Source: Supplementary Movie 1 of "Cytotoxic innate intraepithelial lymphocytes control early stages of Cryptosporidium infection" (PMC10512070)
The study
The authors grow 3D organoids from small-intestinal crypts of female C57BL/6 mice in Matrigel, infect them with the parasite Cryptosporidium parvum (IOWA strain), and co-culture them with innate intraepithelial lymphocytes from Rag2-/- mice to study early defence of the gut epithelium.

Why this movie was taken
It documents the infection method. The parasite infects gut cells from their apical side, which faces the organoid lumen, so a glass capillary (15 µm diameter) mounted on a Leica DMI 4000B microinjector is used. It is loaded with trypsin-treated oocysts (250 per µl) in excystation medium containing Fast green dye, which marks injected organoids; the methods give about 200 nl per organoid. The view is a single panel of transmitted light in colour, with a blue-green cast. There are no fluorescent markers, and no lymphocytes are mentioned for this movie. No clock or scale bar is visible in the frames supplied; frame interval and playback speed are not stated.

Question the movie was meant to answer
Where does the dyed suspension go when it is injected, and how do the organoids respond to the procedure?

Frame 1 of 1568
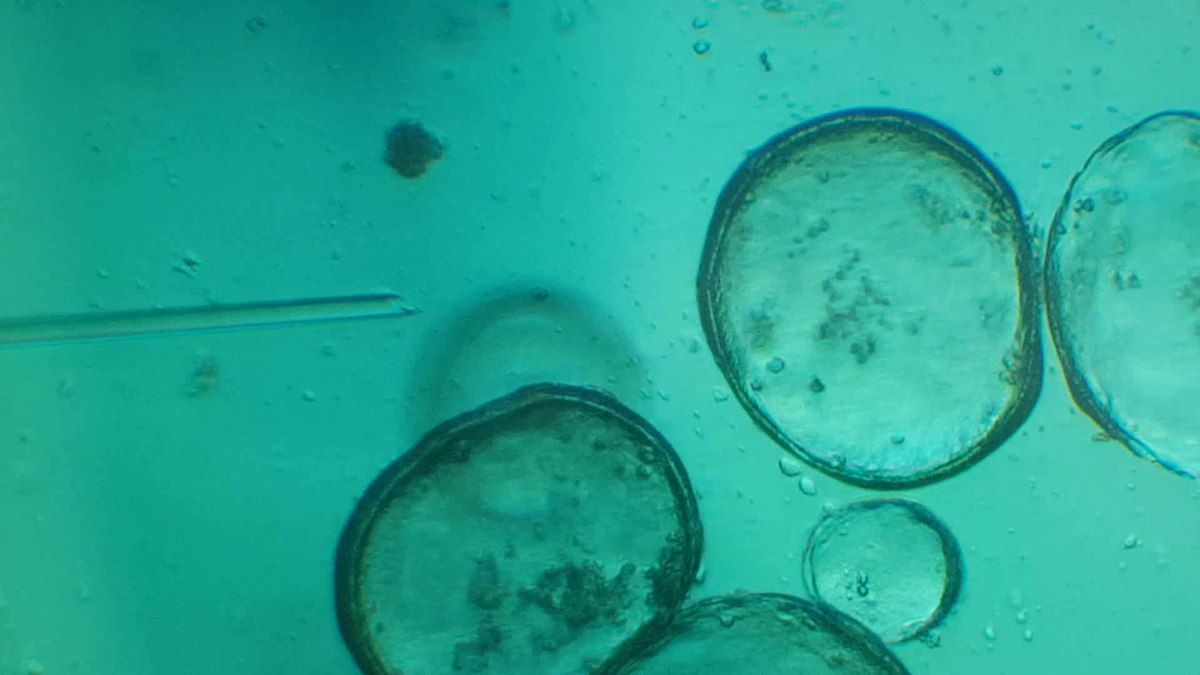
Each organoid is a closed sac of small-intestinal epithelium grown from crypt cells: a single cell layer whose basal side faces the Matrigel and whose apical side faces a sealed lumen. Tight junctions between the cells normally keep luminal and outside fluid apart, and in such cysts ion secretion into the lumen draws in water and keeps the wall stretched. Here the organoids are rounded and thin-walled, without crypt buds, which fits distended cysts probably rich in stem and progenitor cells. The dark clumps within the larger ones are probably dead cells shed from the epithelium, which have no way out.

That closed polarity is the obstacle for *C. parvum*. Sporozoites released from oocysts invade at the apical membrane, so parasites added to the medium would meet the wrong side. The capillary must pierce the wall and deliver oocysts to the lumen, testing whether the epithelium retains the fluid, stretches, or leaks.

For now the capillary tip lies in the matrix, short of the organoids, and their outlines are smooth and intact. No lumen holds an obvious dye load; the nearest organoid looks somewhat darker, but its surroundings are dimmer and another, out-of-focus organoid overlaps it, so earlier injection cannot be judged.

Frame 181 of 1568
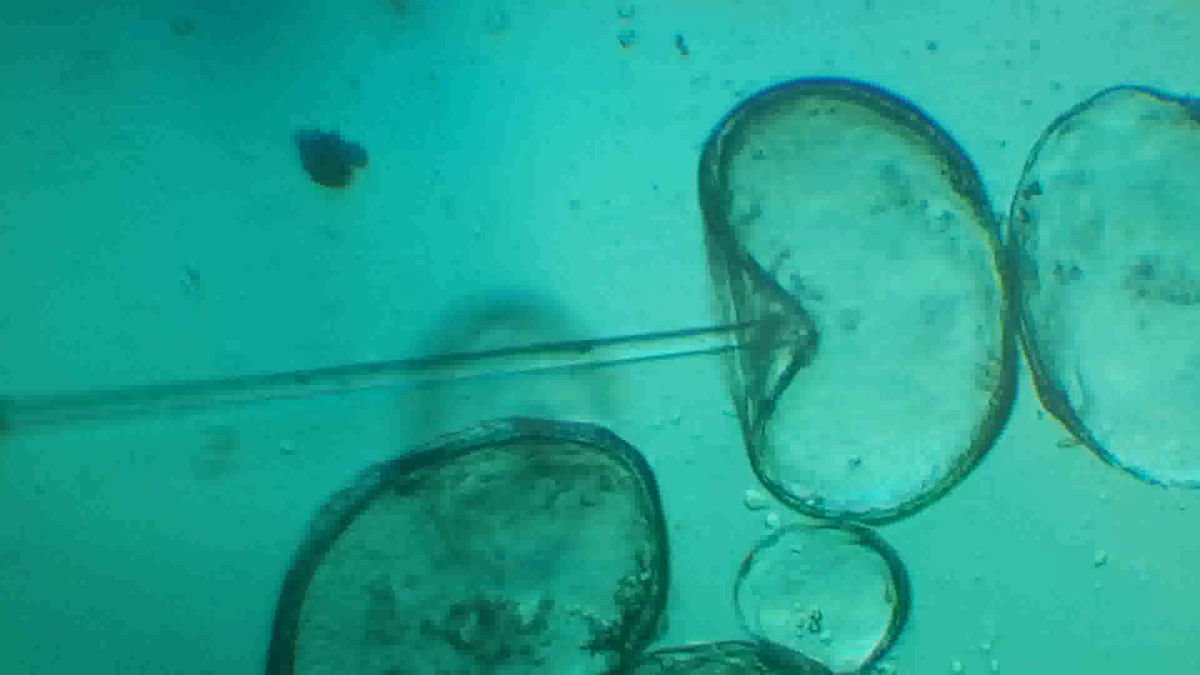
The epithelium is resisting puncture: its wall folds inward ahead of the capillary instead of opening. The near side of the targeted organoid flattens while the tip still appears short of it, so the Matrigel probably transmits the push first. The wall then dents and is drawn into a steep cone around the tip. Cell-cell junctions, the actin cytoskeleton and the basement membrane probably let this thin sheet bend and stretch as one piece.

The lumen behaves like a sealed, fluid-filled chamber. As the organoid is compressed along the push, it lengthens crosswise and presses against its neighbour rather than collapsing, which argues against a large leak.

The tip therefore lies within the organoid's original outline but probably still outside its lumen, in a pocket lined by the basal surface. The wall looks continuous around it and no dye enters the lumen, although a small puncture hidden in the fold cannot be excluded. Oocysts released here would probably miss the apical membrane.

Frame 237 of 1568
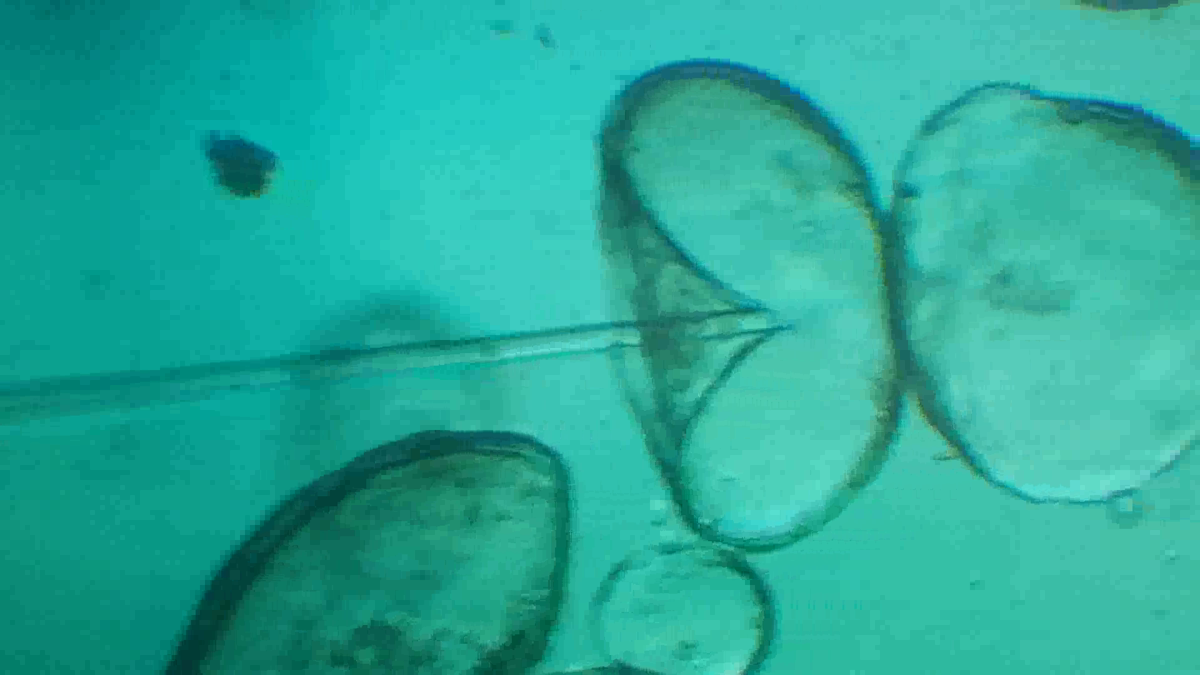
The epithelium keeps yielding as a stretched sheet and remains closed over the tip. The blunt inward fold deepens gradually into a sharp, straight-sided cone, which suggests that tension is concentrating on the few cells stretched over the glass. The two sides of the fold converge to a point at the capillary's end throughout; motion blur softens that point at the close of the interval, but the cone does not slip back along the glass, as a punctured sheet under this much tension would be expected to do. A tiny hole plugged by the glass cannot be excluded.

The organoid has not deflated. It lengthens further crosswise, by roughly a tenth, and flattens more broadly against its neighbour, as a closed fluid volume would.

No dye cloud appears in the lumen. The tip probably still sits in a pocket lined by the basal surface, so oocysts released now would miss the apical membrane.

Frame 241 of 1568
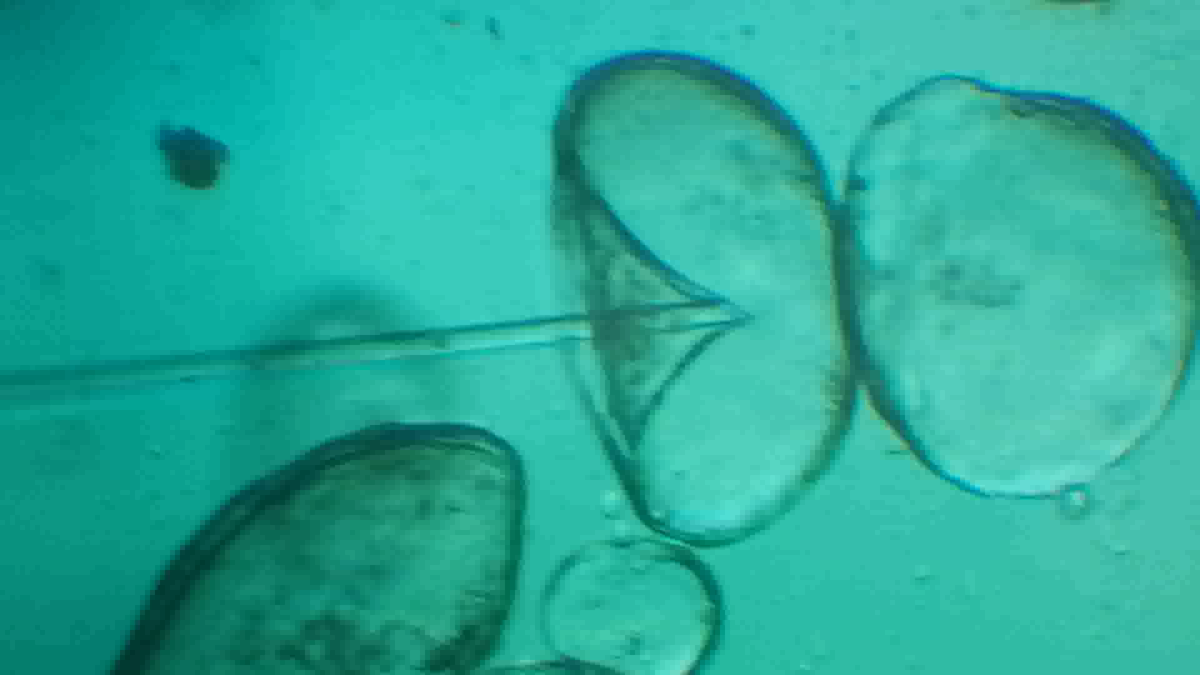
The epithelium probably still encloses the capillary tip. The sides of the inward fold meet in a closed point around the glass. Part of this pointed outline could be the end of the glass itself, so a small hole cannot be excluded.

The tissue hardly changes otherwise. The whole field shifts together, with the tip keeping nearly the same depth in the organoid, so this is not the organoid moving or recoiling. Its bent, elongated shape and broad contact with its neighbour persist, which indicates that it still holds its luminal fluid. A sheet that had torn widely would be expected to relax from the cone and let the chamber sag.

No dye appears in the lumen. The oocysts therefore probably remain separated from the apical membrane by a thin, strongly stretched layer of cells.

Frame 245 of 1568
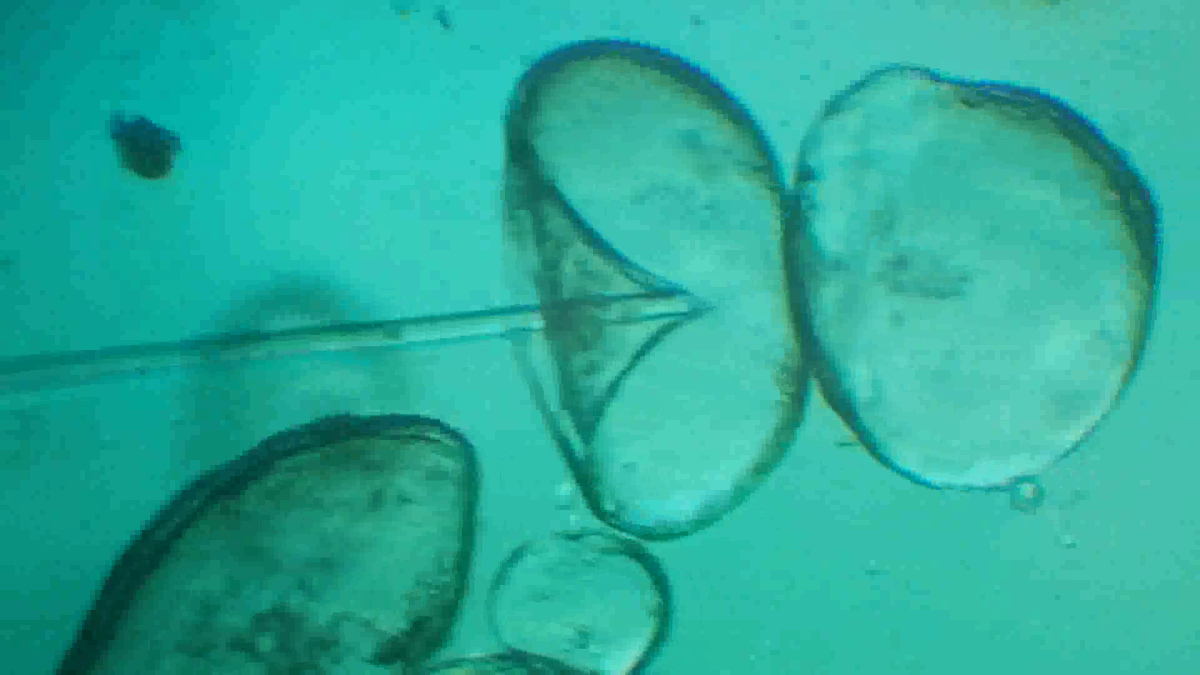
The epithelium is holding steady under load, with no visible response of its own over these few frames. The capillary, the organoids and loose debris in the matrix all shift together by about the same amount, so the view or stage moved and the tissue did not. Relative to the organoid, the tip goes no deeper. The inward fold keeps its steep sides and still closes to a point around the glass, and the organoid remains bent and pressed against its neighbour.

This persistence supports the reading that the stretched sheet and its enclosed luminal fluid are still balancing the push, without a large tear or leak. The interval is too short to rule out slow relaxation of the cells or a small hole sealed around the glass. No dye enters the lumen, so there is still no evidence that oocysts have reached the apical side.

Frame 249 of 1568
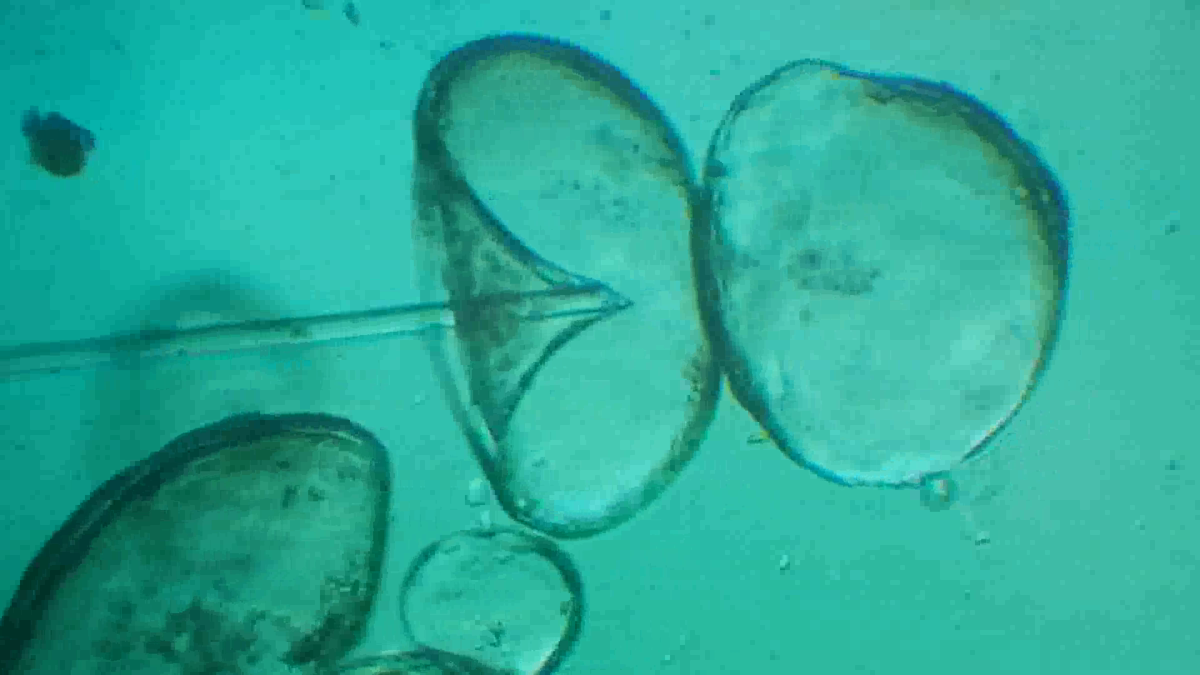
The epithelium is still stretching rather than visibly opening. Measured against the neighbouring organoids and matrix debris, which again shift together, the capillary and the point of the fold have moved slightly deeper into the organoid, by only a few percent of its width. The fold's sides run up to the glass, and dark edges still converge beyond it to a closed point. That point is probably the most strained part of the sheet, a few cells tented over the tip, although a sharp glass end just through the wall would look similar.

The sealed lumen accommodates this small advance without visible loss of volume: the organoid remains bowed and pressed against its neighbour, and the wall shows no recoil. A large tear is therefore unlikely, but a small hole sealed around the glass is not excluded. No dye enters the lumen, so there is still no evidence that oocysts have reached the apical side.

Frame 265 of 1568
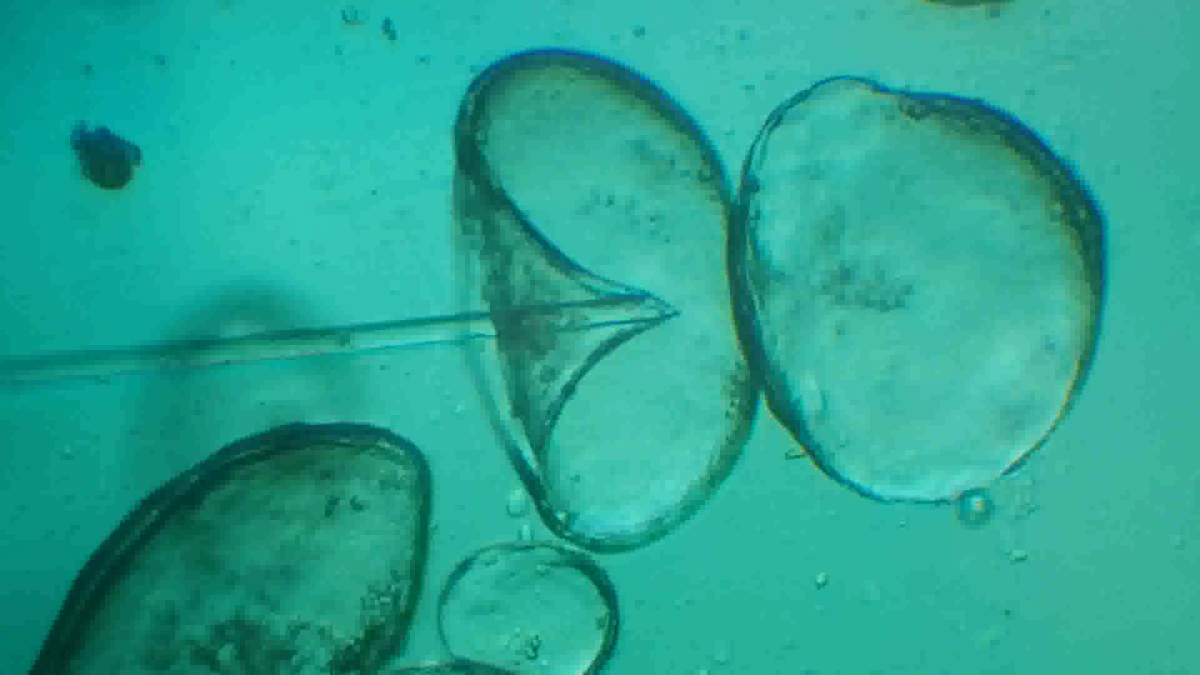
The epithelium keeps yielding without a visible break. Relative to the neighbouring organoids, the point of the fold gains a little more depth, in small increments rather than a jump, and now lies closer to the opposite wall. The sides of the fold are drawn in more tightly around the glass, so more of the stretch is probably being carried by the cells nearest the tip. A sheet that had just been pierced would be expected to slip back along the capillary; here the fold advances with it, which favours an intact or tightly gripped wall.

The organoid becomes very slightly narrower along the push and shows no slackening, so its luminal fluid is probably still retained. The shrinking gap matters because further pushing could bring the tip against the far epithelium before the near wall opens. No dye enters the lumen, so apical delivery remains unshown and a tiny sealed puncture remains possible.

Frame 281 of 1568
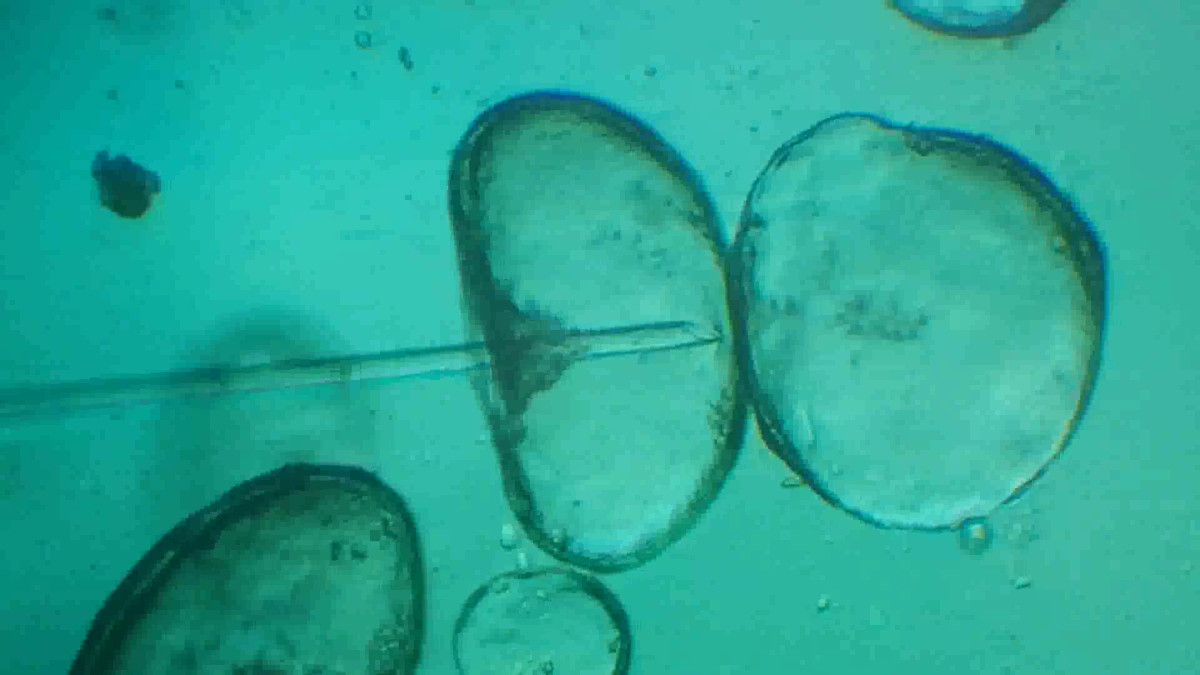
The epithelium has now been pierced. Its inward fold first advances a little further with the glass, then slips back along the shaft within about three frames (271–274), leaving the capillary end exposed in the lumen. This is the recoil expected when a stretched cell sheet opens at its most strained point, and it supports the earlier reading that the wall was still closed. The abrupt part is probably passive elastic release, because it is too fast for cell crawling or wound closure. A short collar of wall stays around the shaft and shrinks more slowly, perhaps through viscous relaxation or friction on the glass.

The organoid shortens crosswise by about 6% and the deep fold on its near side opens out, yet it does not collapse. The collar therefore probably limits leakage, although some luminal fluid could have escaped as the wall opened. The tip now lies almost against the far wall, with no visible sign of a second puncture. Oocysts released here could reach the apical membrane, but no dye has yet entered the lumen.

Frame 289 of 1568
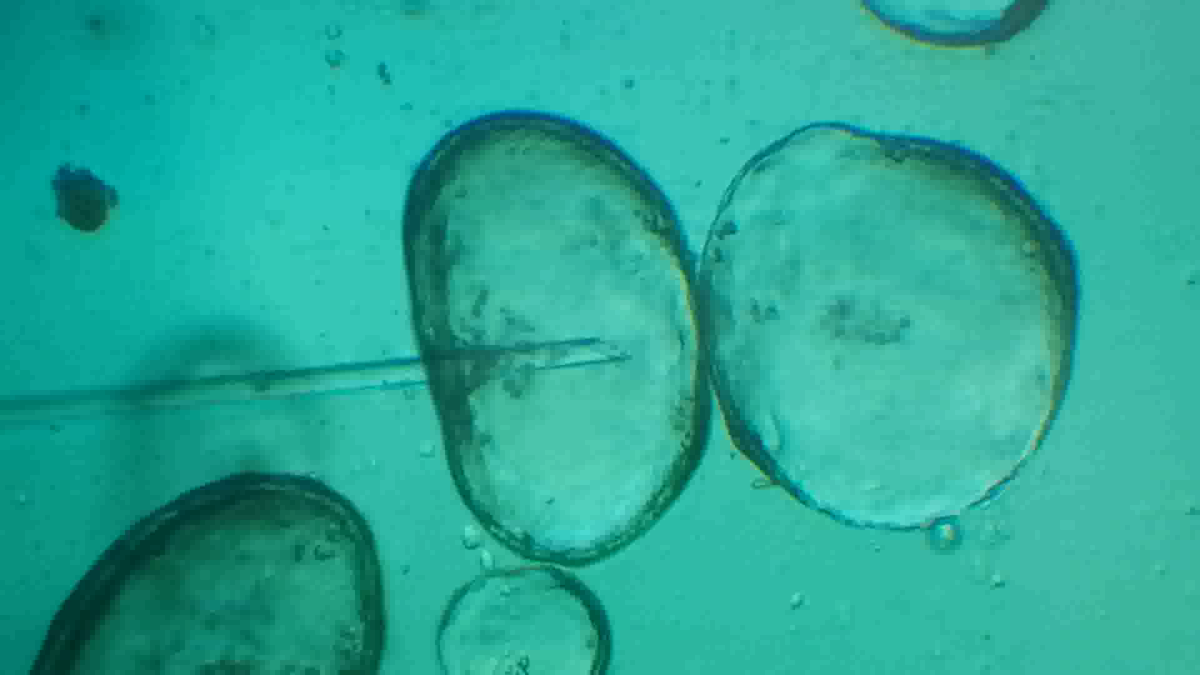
The pierced epithelium keeps relaxing toward its unloaded shape while the capillary is partly drawn back, leaving the tip well inside the lumen. The thick collar around the shaft shrinks steadily as the near wall moves outward. The organoid shortens crosswise and deepens along the capillary, so it is rounding up rather than emptying. This slower phase probably combines elastic recovery with viscous relaxation of the cells and less drag from the retreating glass; nothing points to active wound closure.

The far wall stays smooth and continuous as the tip moves away, which strengthens the reading that it was not punctured. Small clumps now stand out beside the shaft, partly separate from the collar. They may be cells torn loose at the entry site, or crumpled wall and luminal debris, so the damage looks local. The remaining wall probably hugs the glass and limits leakage. No dye plume is visible, so access to the apical surface is established but parasite delivery is not.

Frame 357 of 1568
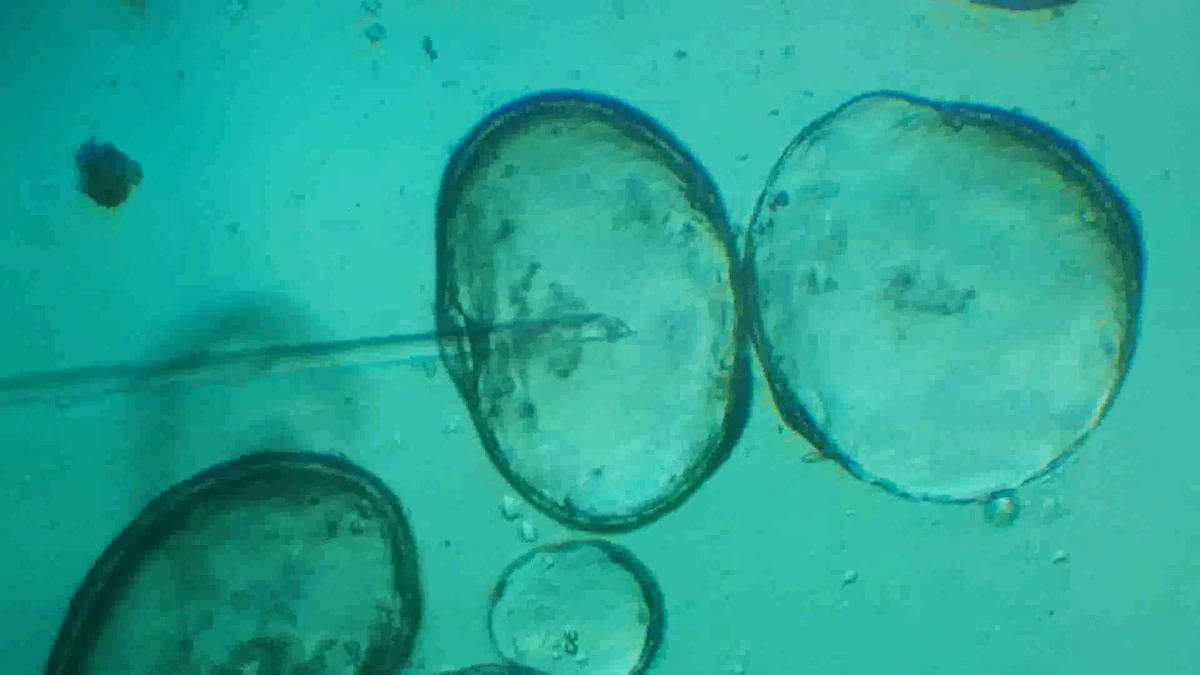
The injured epithelium settles into an oval and now clings to the capillary from the other side. As the glass slides further back, mostly early in the interval, the inward collar disappears. The near wall instead puckers slightly outward where the shaft crosses it. That reversal is good evidence that the rim of the hole grips or sticks to the glass, so friction probably helps keep the puncture sealed.

The organoid shortens slightly crosswise, then holds its shape and outline area, so no continuing leak shows. Recovery is incomplete, however. Before the push it was nearly round; it is now about 1.4 times longer crosswise than along the capillary, its outline encloses roughly a fifth less area at the same magnification, and its wall looks somewhat thicker. Some luminal fluid was therefore probably lost around the time of puncture, letting the sheet slacken, although a bulge in depth could account for part of this.

The clumps near the entry stay with the organoid rather than follow the glass, so they are probably luminal debris or damaged wall. The tip remains in the lumen, well clear of the far wall. Its mouth now looks partly filled, perhaps by a cell fragment or a fluid boundary. No dye plume spreads from it, so delivery of oocysts still is not shown.

